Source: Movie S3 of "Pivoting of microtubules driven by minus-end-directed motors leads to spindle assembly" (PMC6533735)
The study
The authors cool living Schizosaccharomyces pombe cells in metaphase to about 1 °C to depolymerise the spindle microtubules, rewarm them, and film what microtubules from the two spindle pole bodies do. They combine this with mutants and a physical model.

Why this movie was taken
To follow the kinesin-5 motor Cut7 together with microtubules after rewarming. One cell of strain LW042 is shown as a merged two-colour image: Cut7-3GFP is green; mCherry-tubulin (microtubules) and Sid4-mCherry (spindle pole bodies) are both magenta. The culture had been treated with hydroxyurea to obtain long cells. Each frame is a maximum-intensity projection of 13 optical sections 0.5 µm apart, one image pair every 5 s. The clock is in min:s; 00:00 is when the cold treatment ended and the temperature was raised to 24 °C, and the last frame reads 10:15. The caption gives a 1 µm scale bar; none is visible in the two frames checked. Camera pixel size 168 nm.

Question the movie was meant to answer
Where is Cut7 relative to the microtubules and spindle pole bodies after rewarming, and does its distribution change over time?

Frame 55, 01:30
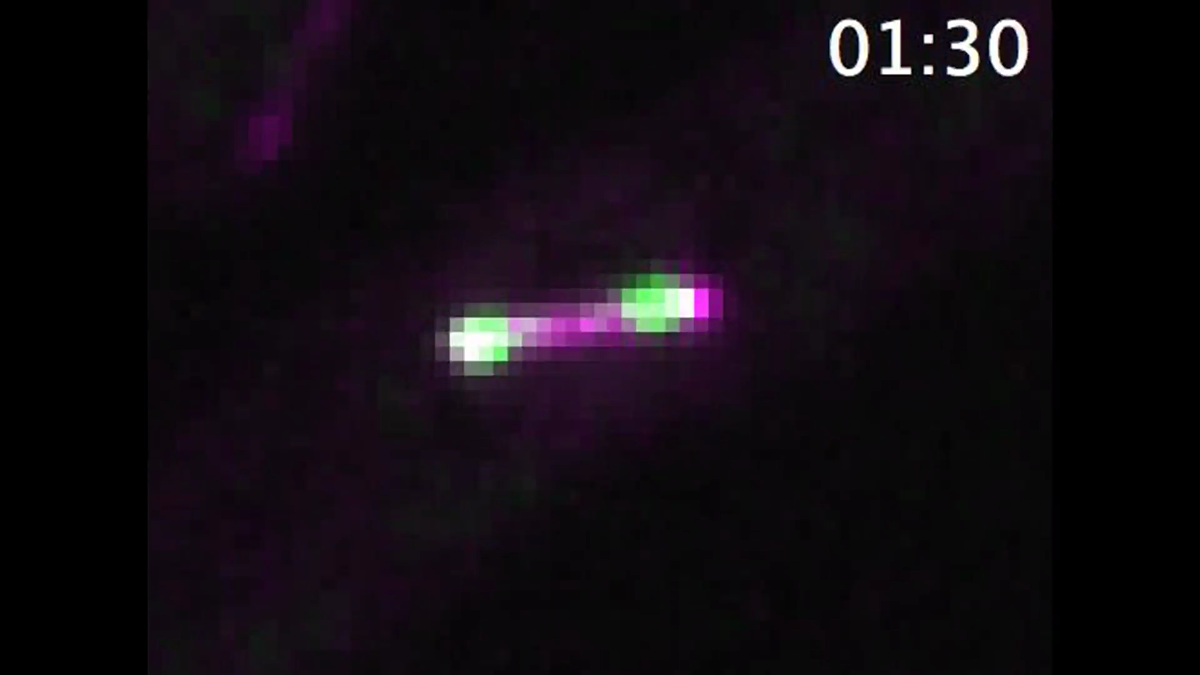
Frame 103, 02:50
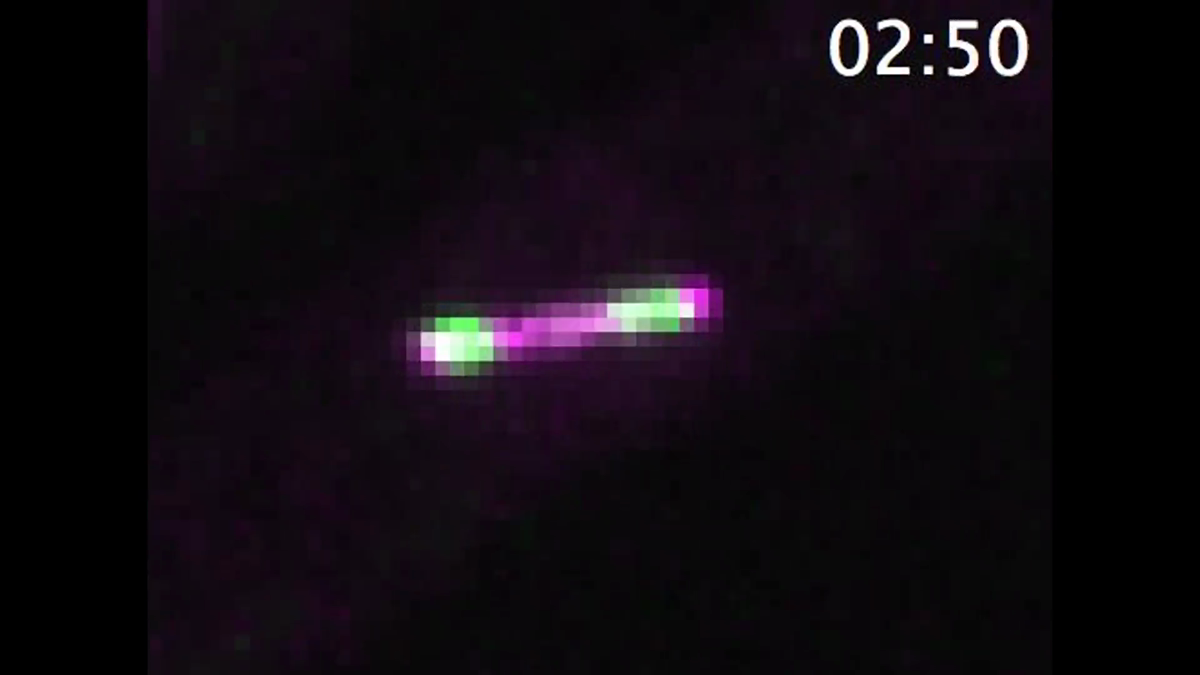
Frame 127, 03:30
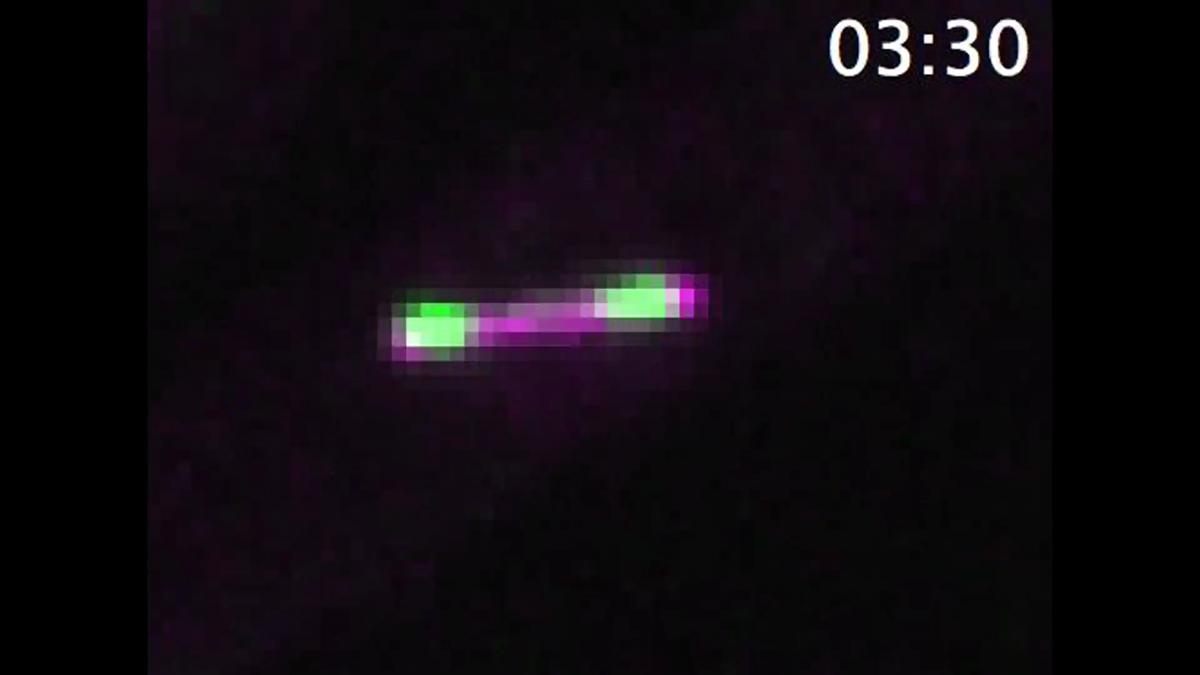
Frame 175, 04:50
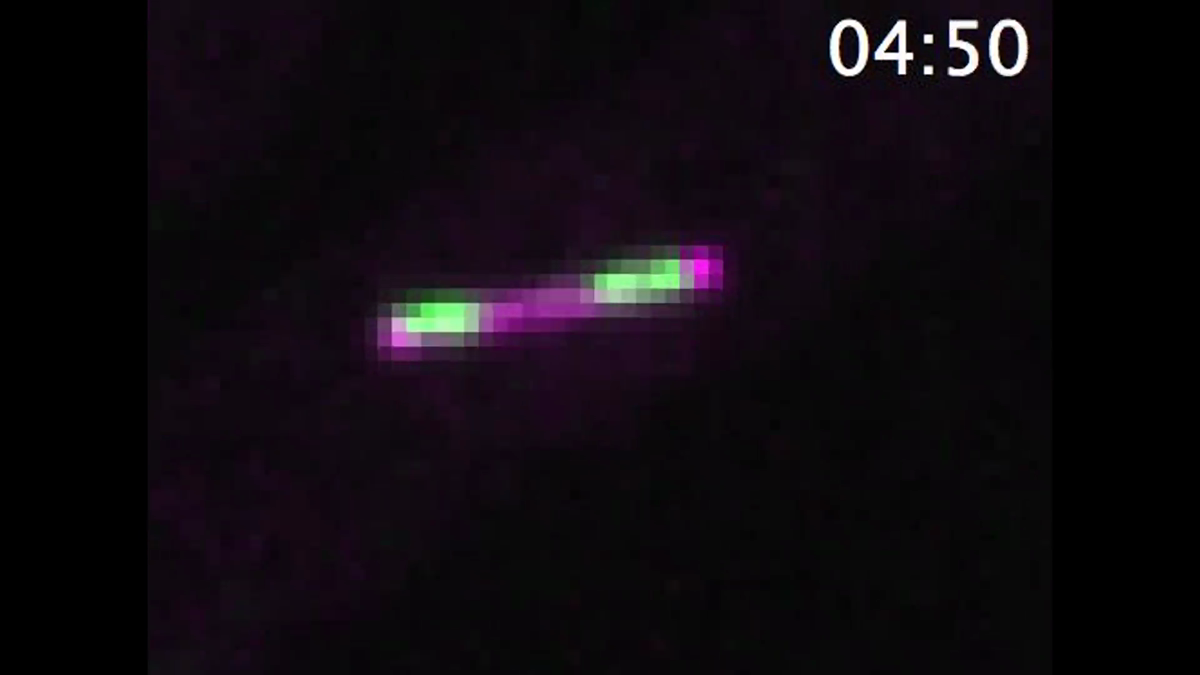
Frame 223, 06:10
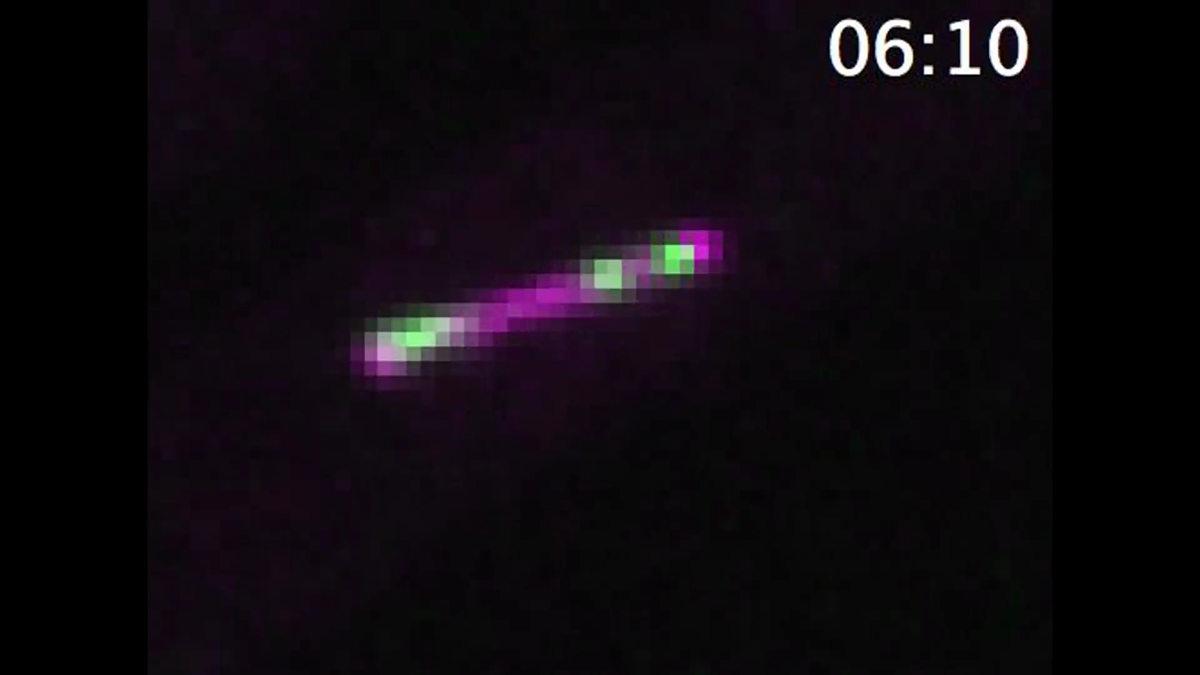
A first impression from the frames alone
The Cut7-poor centre keeps an almost constant length while the spindle nearly doubles. The gap between the inner edges of the two Cut7 pools is about 1.3 µm at 00:35, 01:10 and 02:00, about 1.3-1.4 µm at 03:30, 04:50 and 05:15, and roughly 1.4-1.6 µm from 06:10 to 08:50, when the edges are fainter. Pole separation grows over the same time from about 2.4 to 4.7 µm. Nearly all the lengthening therefore occurs in the Cut7-bearing parts beside the poles. The notes treat 'Cut7 stretches inward' and 'the centre stays Cut7-poor' as separate facts, but together they suggest a zone of regulated length. My guess is that it is an antiparallel overlap held at constant length by matched sliding and plus-end growth, with Cut7 excluded or outcompeted there (for example by Ase1) and retained on parallel half-spindle microtubules. A fixed Cut7 reach from each pole would instead make the gap grow with the spindle.

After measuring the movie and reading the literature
Motor-poor spindle centre stays nearly constant in one cell
In one rewarmed fission yeast cell, the stretch of spindle between the two pole-side pools of the motor Cut7 grew only from about 1.4 to 1.7 µm while the poles moved from about 2.4 to 4.2 µm apart; afterwards the pools faded and the gap could no longer be defined, and none of three other cells shown in the paper's figures demonstrates the same constancy.

The tests that would decide the reader's idea could not be run: the strain has no marker for antiparallel overlap or kinetochores, there are no raw images, and no other movie shows Cut7. What follows rests on one cell, and three others shown as stills do not support a general rule.

After rewarming, the cell rebuilds a straight spindle by about 00:35, with Cut7 in two pools beside the poles and little between them. I straightened the spindle at all 124 time points and measured the distance between the pools' inner edges.

For the first seven and a half minutes the observation holds (1 of 1 measurable cell, 86 time points). The poles moved apart from 2.44 to 4.22 µm while the gap rose from 1.38 to 1.67 µm. The slope is 0.16, with an interval of 0.11-0.20 once correlated time points are allowed for. Simulated pools passed through the same clipping and edge rule give 0.11 for a truly constant gap, 0.66 for a proportional one and 1.05 for pools of fixed reach. A fit ignoring clipped pixels is flat up to 05:55, and late pole-bound spots follow the poles with slope 0.94.

Against this, very low or high cut-offs give slopes of 0.3-0.4, and a fixed brightness threshold gives 0.87. From about 07:45 each pool resolves into a pole spot and a faint inner streak, Cut7 falls by more than half overall, and the gap depends on which feature is called the edge. Constancy to 08:50 cannot be claimed. Among the other cells, S2c's gap opens as its poles part, S2b has Cut7 across the centre, and S2a has only one straight frame.

That the gap is a regulated overlap excluding Cut7 is untested. Tubulin is only about 10% brighter in the centre. Published overlaps are longer: the whole metaphase spindle, about 2 µm in anaphase B, or 3.2-5.0 µm by tubulin brightness. Ase1 is not the obvious excluder before anaphase (but see), and kinetochore-bound Cut7 is a real alternative.

The source paper says Cut7 broadens into several streaks and plots this cell only to 0:35. The nearest paper, a review, already places Cut7 near the poles and Klp9 at the midzone, and constant midzone length is established for anaphase B. What remains as new is one cell's gap time course during slow elongation.

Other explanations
1. Kinetochores or kinetochore fibres set the inner edges (about 25%). For: Cut7 is reported at kinetochores of misaligned chromosomes (review); discrete inner spots part from pole spots after about 05:45. Against: pools are continuous from the poles for 5 min. Untested: no kinetochore marker in this strain.

2. Coincidence in one cell: Cut7 spreads inward at a rate that happens to match pole movement, with no regulated zone (about 25%). For: n=1; slope interval 0.11-0.20 excludes zero; S2b fills the centre and S2c's gap opens from about 0.65 to 1.3 µm by eye. Against: fixed reach fits about fourfold worse than constant, but that does not exclude a coincidental inward spread.

3. Display clipping or fading as the sole cause up to 07:40 (about 5%). For: clipping to about 06:00; absolute thresholds give a growing gap. Against: clipping in simulation adds slope rather than hiding it (constant 0.04 to 0.11, fixed reach stays at 1.05); fit without clipped pixels is flat. After 07:45 artefact and real redistribution cannot be separated.

4. Fixed reach from each pole: rejected for this cell between 00:35 and 07:40 (RMSE 0.46 µm; simulated slope 1.05 against 0.16 seen). It does look right for the shorter spindle in S2c.

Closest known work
Nearest: PMC7290485 (opened at passages), a review stating that Cut7 mainly accumulates near the SPB and crosslinks mainly parallel microtubules while Klp9 holds the midzone. Same: pole-side Cut7, Cut7-poor middle. Left as new: only the time course of the gap in one slowly elongating, rewarmed spindle.
PMC9018073 (opened at passages): midzone keeps constant length in anaphase B through rescue at its edges. Same: constant central zone, growing flanks. Differs: no Cut7 boundary in the passages read.
PMC6391065 (opened at passages): midzone length rather constant during elongation, scaling with cell size (3.2 µm wild type, 5.0 µm long cells). Differs: longer than the gap here.
PMC4290452 (opened at passages): overlap spans metaphase spindles, about 2 µm in anaphase B.
PMC6826280 (opened at passages): Peg1 midzone-restricted before anaphase; Ase1 mainly in anaphase.
PMC5442317 (opened at passages): Ase1 recruited before anaphase.
PMC6517423 (opened at passages): Cut7 and Klp9 collaborate in anaphase B; no gap.
Akera 2015 (Mad1-Cut7 at kinetochores): not opened, known here through the review.

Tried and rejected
Absolute green thresholds (follow fading). Proportional and fixed-reach models (worse fit; wrong slopes in simulation). Steepest-gradient edge (jumps to pole spots after about 06:30). Inner-streak edge after 08:00 (too noisy). Plain regression errors (too small because of lag-1 correlation 0.85; replaced by block bootstrap). Movie S1 tubulin as an overlap measure: no symmetric bright centre and it ends soon after alignment. Searches for a dedicated Cut7 localisation or bidirectional-motility paper returned none.

